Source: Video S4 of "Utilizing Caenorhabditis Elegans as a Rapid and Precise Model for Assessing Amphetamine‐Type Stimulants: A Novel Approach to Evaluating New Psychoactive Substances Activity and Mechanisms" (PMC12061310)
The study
The authors place C. elegans in solutions of amphetamine-type stimulants and related compounds, score their swimming over 10 min, and compare compounds, mirror-image forms and worm mutants.

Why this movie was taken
It is one of a set of example recordings of the swimming assay, one per classic drug. Day-1 adult worms were transferred to 10 mM MDMA solution. By the methods, a trial uses about 8–12 worms in 20 µL of 200 mM sucrose with 1% DMSO in a glass spot plate well. The strain is not given for the movie; probably wild type (N2). There is one panel, in transmitted light, with no fluorescent marker; the blue tint is not a signal. The first frame shows the field without obvious worms; they are present in the last. Recorded continuously for 10 min and shown at 30x speed. No clock or scale bar is visible. The drug is taken from the caption number; no label in the frames confirms it.

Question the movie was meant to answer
How do the worms' posture and swimming movements behave over 10 min in MDMA solution, and do the worms differ from one another?

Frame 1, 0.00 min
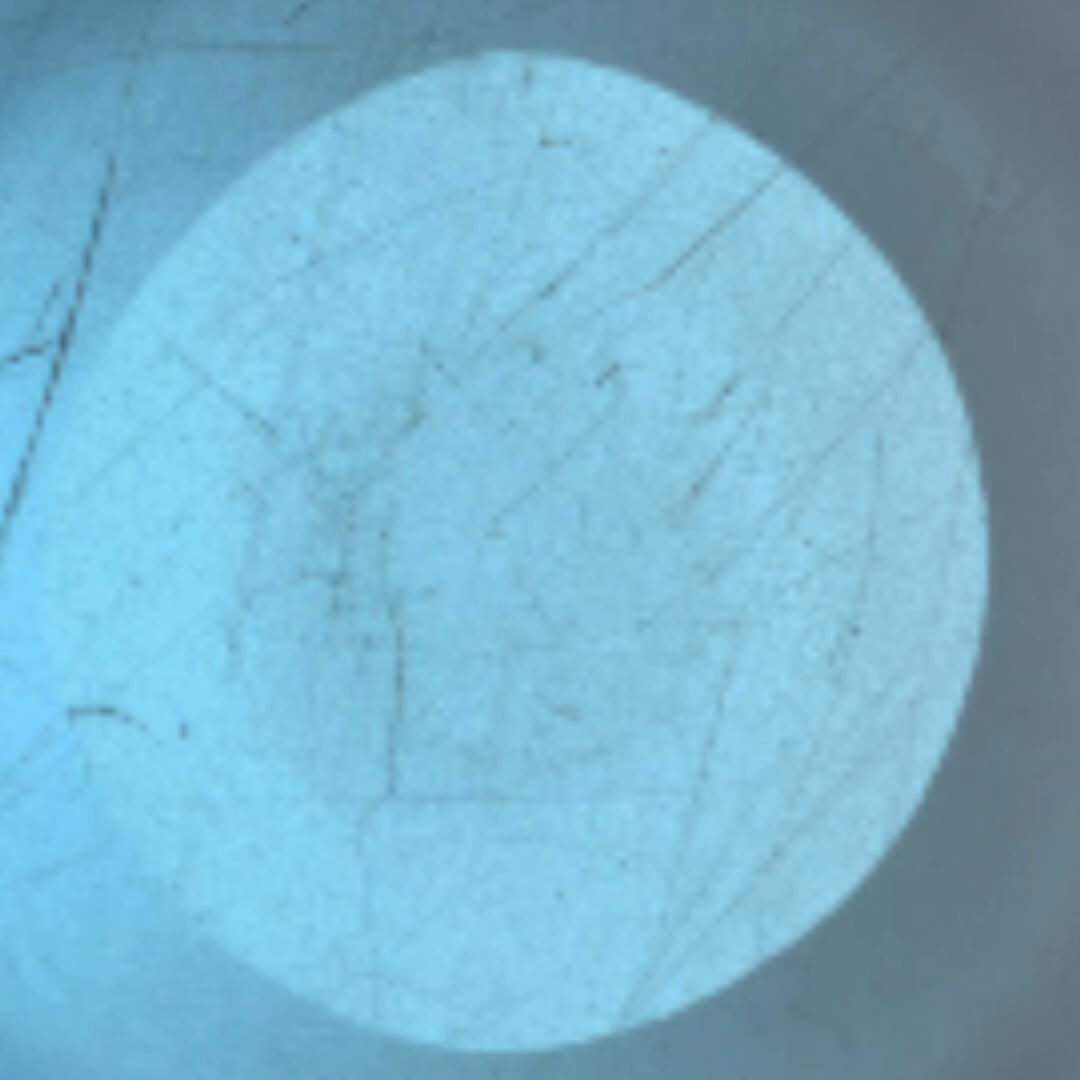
The system is the swimming circuit of day-1 adult *C. elegans*, although no worm can yet be identified. In liquid, a healthy worm thrashes: cholinergic motor neurons contract body-wall muscle on one side while GABAergic neurons relax the opposite side, and the bend travels along the body, about two cycles per second in wild type. Dopamine and serotonin modulate this rhythm: in other work dopamine favours crawling, whereas serotonin promotes the switch into swimming. Excess extracellular dopamine, as when the transporter DAT-1 is lost, causes swimming-induced paralysis through the receptor DOP-3 on cholinergic motor neurons (PMC4065251), and amphetamine causes a similar paralysis that depends largely on DAT-1 (PMC5972276).

MDMA in mammals drives monoamines out through their transporters, serotonin especially. In worms it could act through DAT-1, the serotonin transporter MOD-5, the vesicular transporter CAT-1, or amine-gated channels, and at 10 mM less specific effects are possible. The movie tests whether worms keep thrashing, slow, or hold abnormal postures, and whether they do so together. Posture alone cannot identify the target.

For now the well shows no body with a worm's smooth, tapered outline; the straight, branching lines look like scratches in the glass. The worms have probably not been added yet, so this frame gives no behavioural baseline, and drug exposure probably starts later than time zero.

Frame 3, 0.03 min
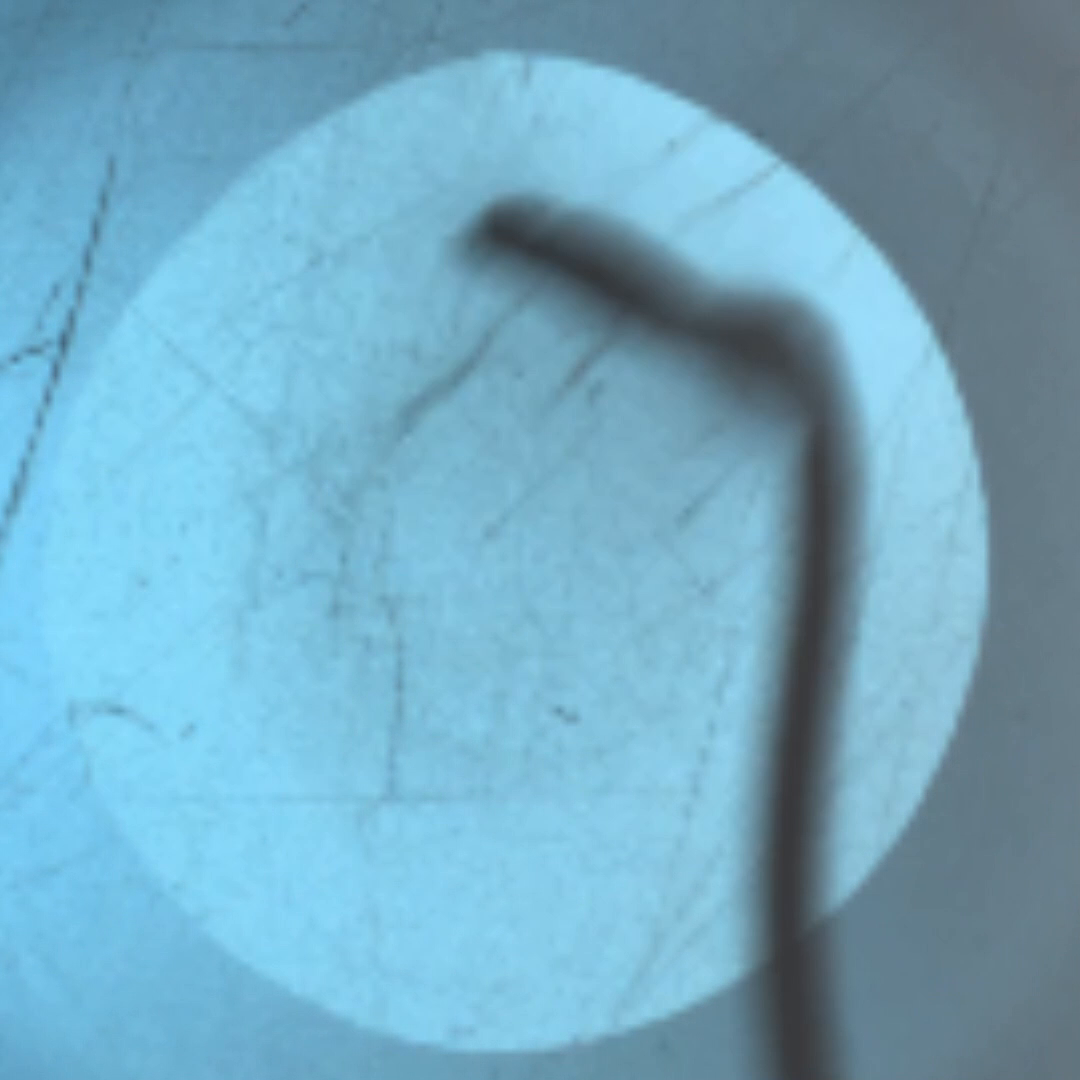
The worms are probably being transferred now, so drug exposure would begin at about this point, as the first note expected. A thick, blurred, bent rod has entered the well. It is far too large and rigid to be a worm and is most likely the wire pick used to carry them. No worm can be identified with confidence: the fine dark streaks beside the wire resemble the scratches seen before, possibly distorted as the wire bends the liquid surface, though a worm leaving the tip cannot be excluded.

Released worms must change from crawling to swimming, and a drug that releases both dopamine and serotonin could push that choice in opposite directions. MDMA must also pass the cuticle or be swallowed, so the first movements will probably reflect handling and immersion as well as the drug.

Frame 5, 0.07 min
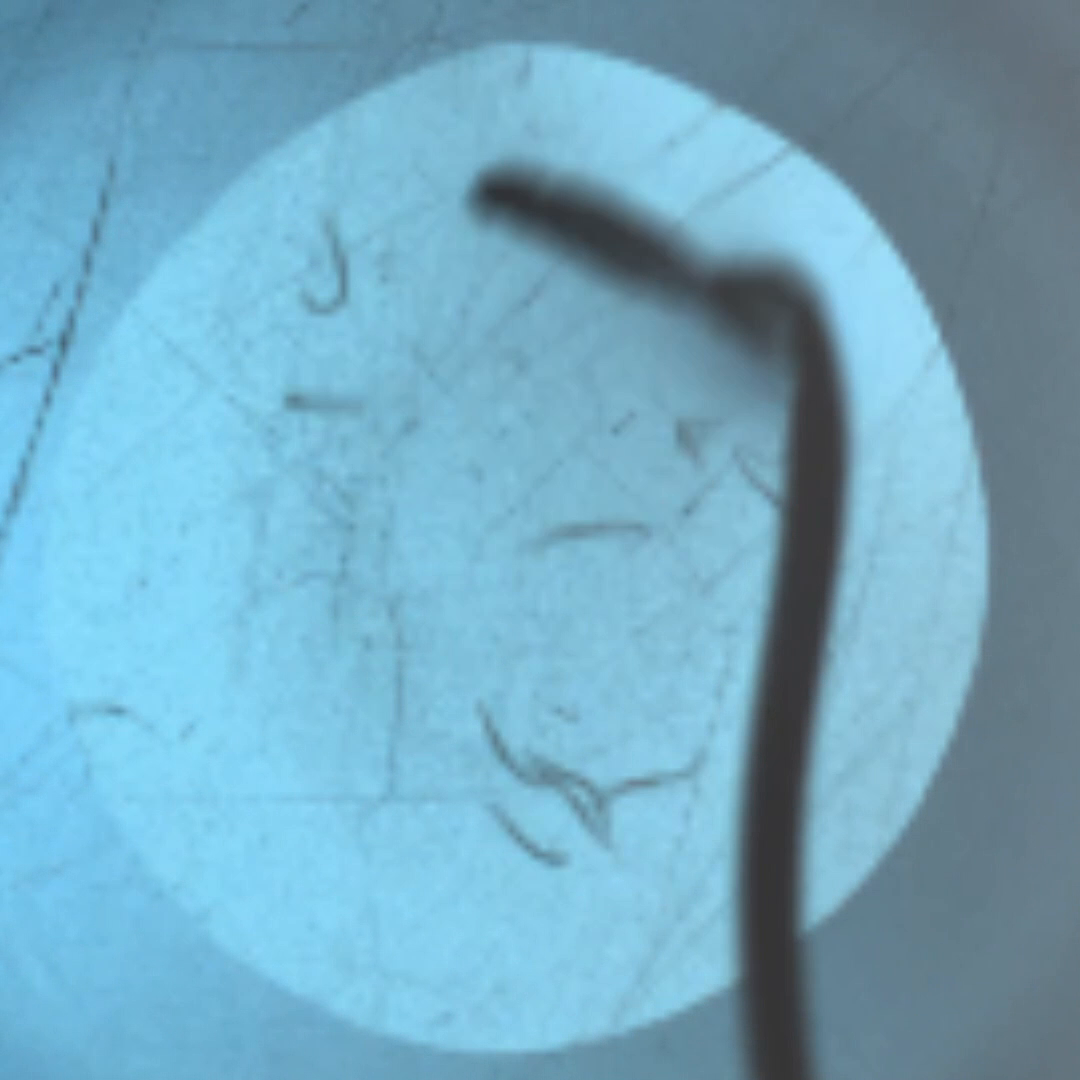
The worms are now in the MDMA solution, released within the last couple of seconds, so exposure starts at about this point and the first note's expectation holds. Roughly eight or nine smooth, tapered bodies can be made out, including a group overlapping too closely to count exactly.

The worms' postures already differ: one is hooked into a J, others are nearly straight or gently curved. That fits animals caught at different phases of swimming, where dorsal and ventral muscles take turns contracting. Smeared, fan-like outlines near the wire and in the group suggest bodies swinging during the exposure, though overlapping worms or blended frames could also produce them. A single hook cannot yet be called an abnormal posture, nor a straight body paralysis.

Little drug has probably crossed the cuticle or been swallowed this soon, so this is closer to a handling-and-immersion baseline. The wire is still present and may be stirring the liquid, so clustering need not be behavioural.

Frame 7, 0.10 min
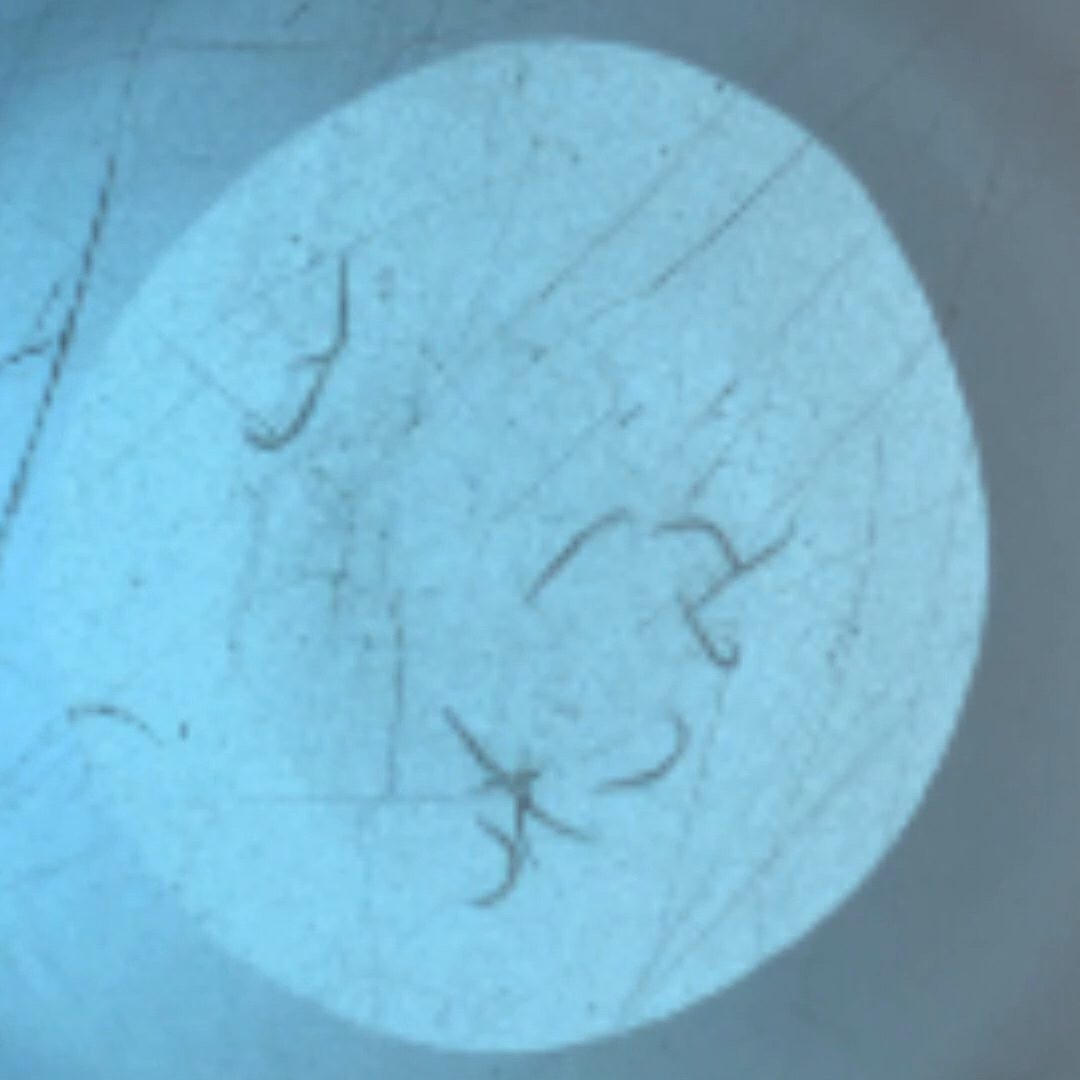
The worms' motor circuit is still producing bends a few seconds into exposure. The worm nearest the centre of the well has gone from almost straight to clearly arched, and others now range from shallow arcs to tight hooks. Because they bend differently at the same moment, each is probably running its own rhythm of alternating dorsal and ventral contraction. Withdrawal of the wire may have stirred the liquid and carried worms together, so their new positions are weak evidence of swimming; changes in body curvature are better evidence of muscle activity.

With the wire gone, about ten worms can be made out, several of them crossing, which fits the stated 8–12. One thin arc near the well's edge kept its shape and place; it could be a still worm or a mark in the glass, so I would not call it paralysed.

At two seconds between frames, a normal worm would complete about four cycles, so beat rate cannot be read here. The strong hooks probably do not yet reflect MDMA.

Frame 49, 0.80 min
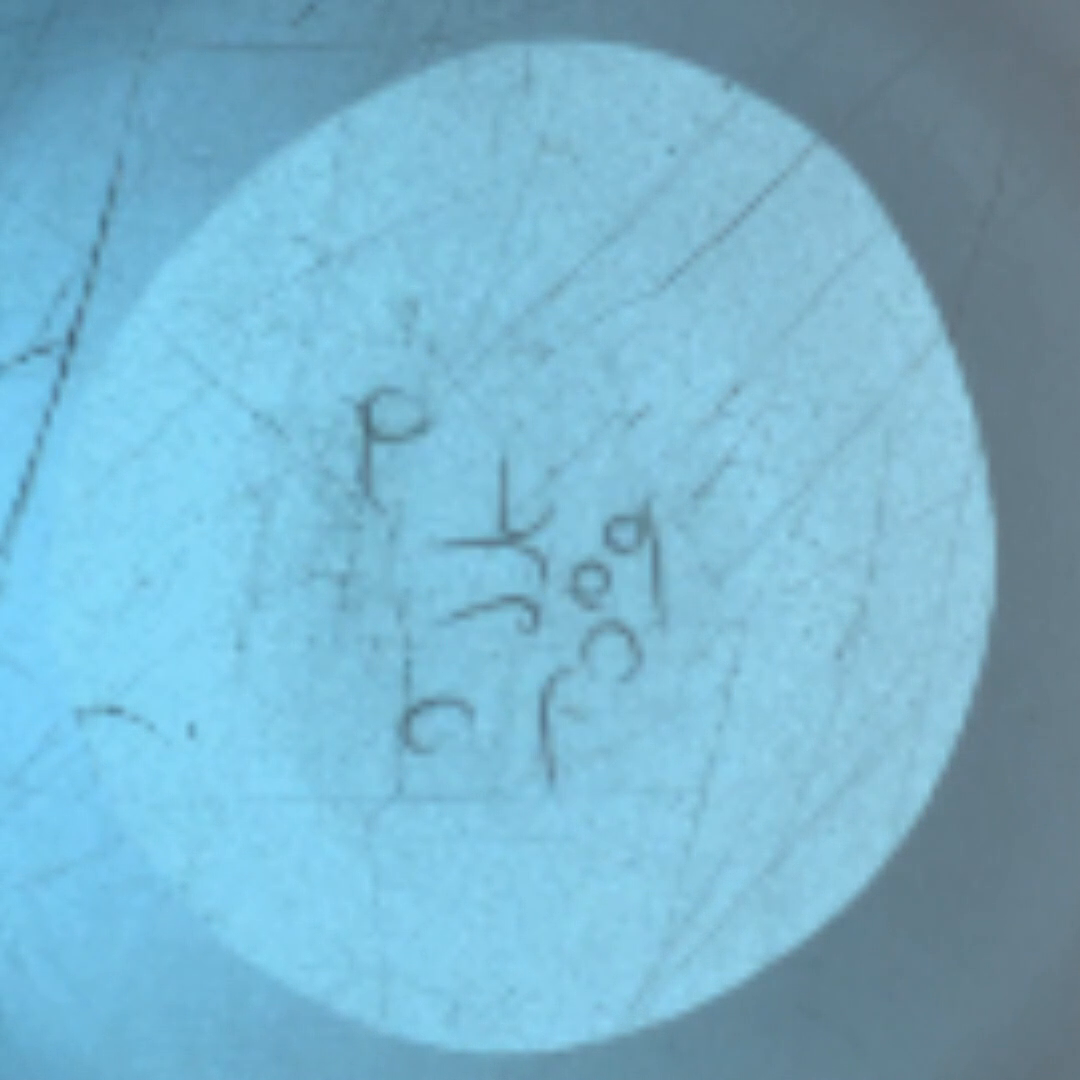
The worms' motor circuits stay active about 40 s after release: bodies keep changing between straight, C-shaped, hooked and S-shaped, so no general paralysis has set in. The thin arc near the edge has not changed shape or moved relative to the scratches, so it is probably a mark in the glass.

Some worms bend much further than a usual swimming C, and this began almost at once. At 0.17 min, about six seconds after release, the worm near the centre of the well was wound into a small closed ring, and two seconds later it had opened into a C. Afterwards a tight curl recurs at nearly the same place on one side of the group, and two almost closed rings lie there now, while neighbours are open or nearly straight. Closing a ring takes strong contraction along one side of the body with little opposing bend. The first ring came so early that a deep turn, handling, immersion or sensory neurons touched by the solution explain it more easily than drug inside the body; the later curls could include early drug action. Crossing makes identities uncertain, so the recurring curl may be one worm holding it or several coiling briefly.

The worms have also gathered toward the middle of the well, possibly by settling down its curved floor while swimming; attraction need not be involved.

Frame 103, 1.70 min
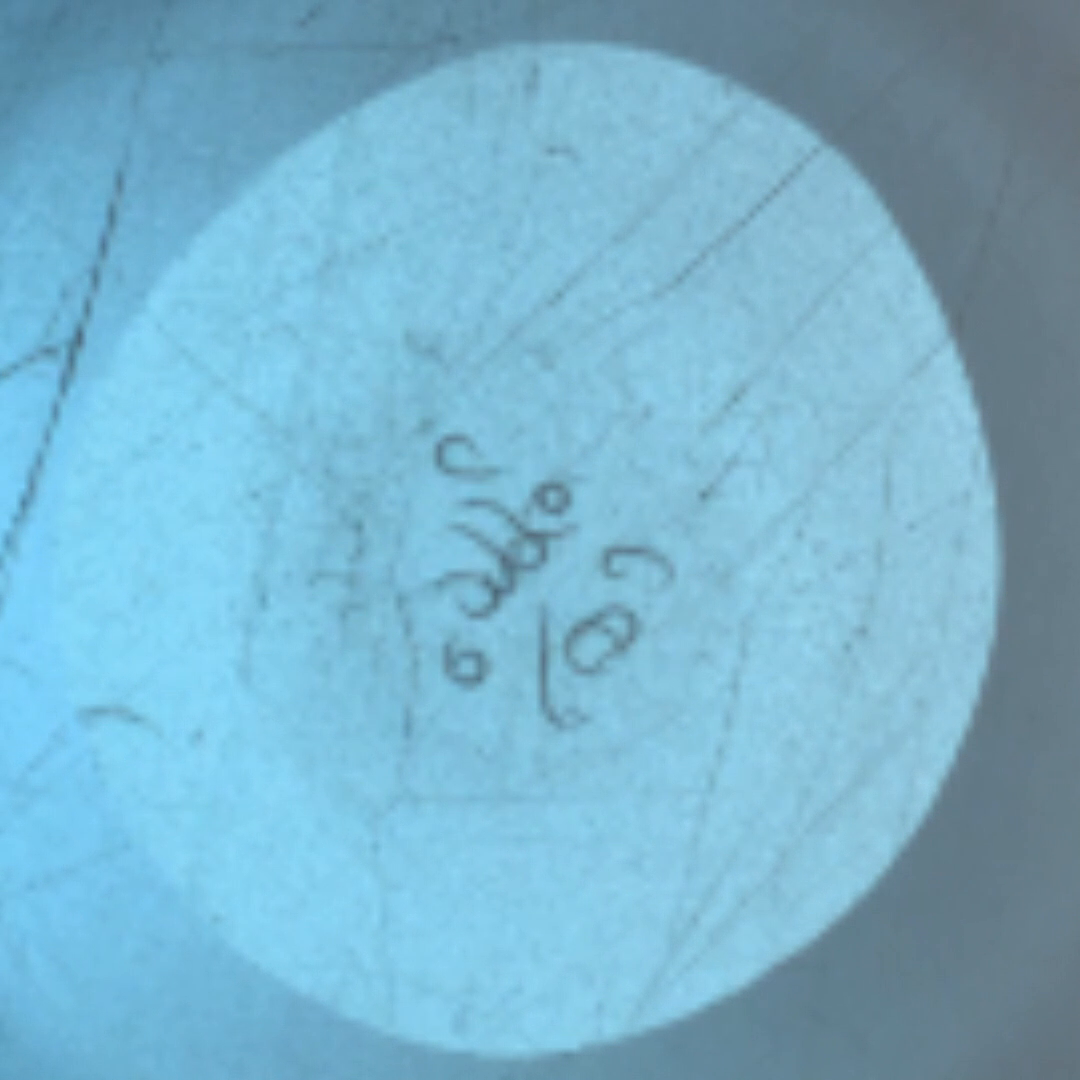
About a minute and a half after release, several worms repeatedly bend into tight coils, but they have not stopped moving. Bodies still change between extended, hooked and S-shaped forms, and a largely extended phase early in the interval is followed by more loops. About four nearly closed rings are now visible, two apparently overlapping, beside one long, hooked worm. Coiling is therefore not confined to one animal, which partly answers the earlier question, and it is uneven across the group. A small ring recurs near the middle of the well, so one worm may stay coiled, though crossings prevent certain tracking.

Such coils need sustained or excessive contraction on one side. MDMA-driven amine signalling may be disturbing the cholinergic and GABAergic balance that normally relaxes the opposite side and passes the bend along the body. Repeated deep turns, contact between worms or the sucrose solution remain alternatives without a vehicle control. The changing postures argue against general paralysis, but the beat rate remains unreadable.

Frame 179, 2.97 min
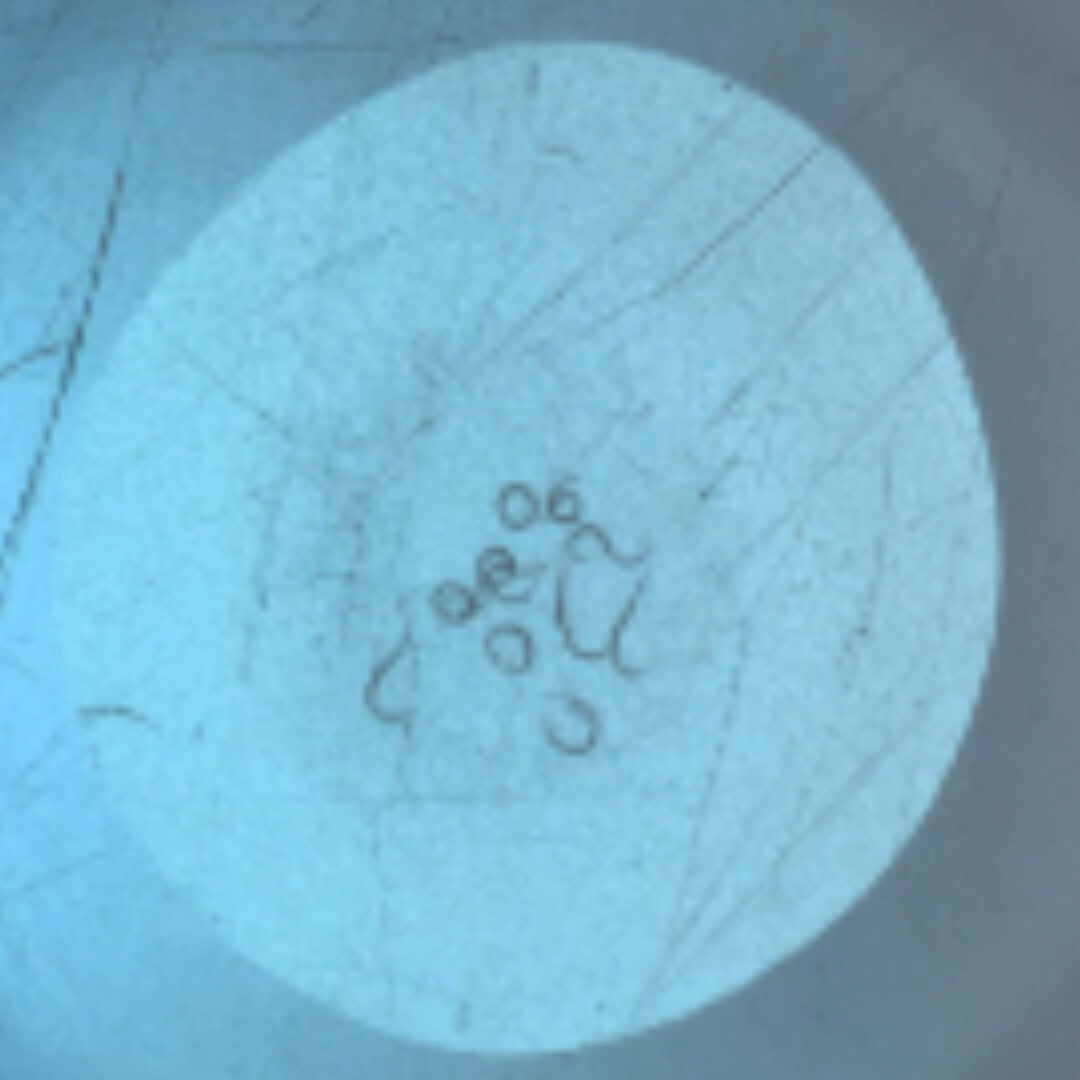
The worms now divide into one that probably holds a coil and several that enter and leave coils. A small, tight ring stays in nearly the same place beside the group for most of this interval, strengthening the earlier suspicion of a persistently coiled worm, although contact with a second ring briefly blurs its identity. Around it, several bodies open into long S-shapes partway through, then about six closed or nearly closed rings lie beside hooked and extended worms. Coiling has therefore come and gone rather than built up steadily.

The S-shapes show that these worms can still contract opposite sides at different points along the body, so their muscles and motor neurons work. The circuit probably slips intermittently into one-sided contraction that it fails to reverse promptly. In other work, mutants with weakened acetylcholine signalling also coil, so excess amine is not the only route. The persistent ring could be an inactive worm, but the rest are not paralysed.

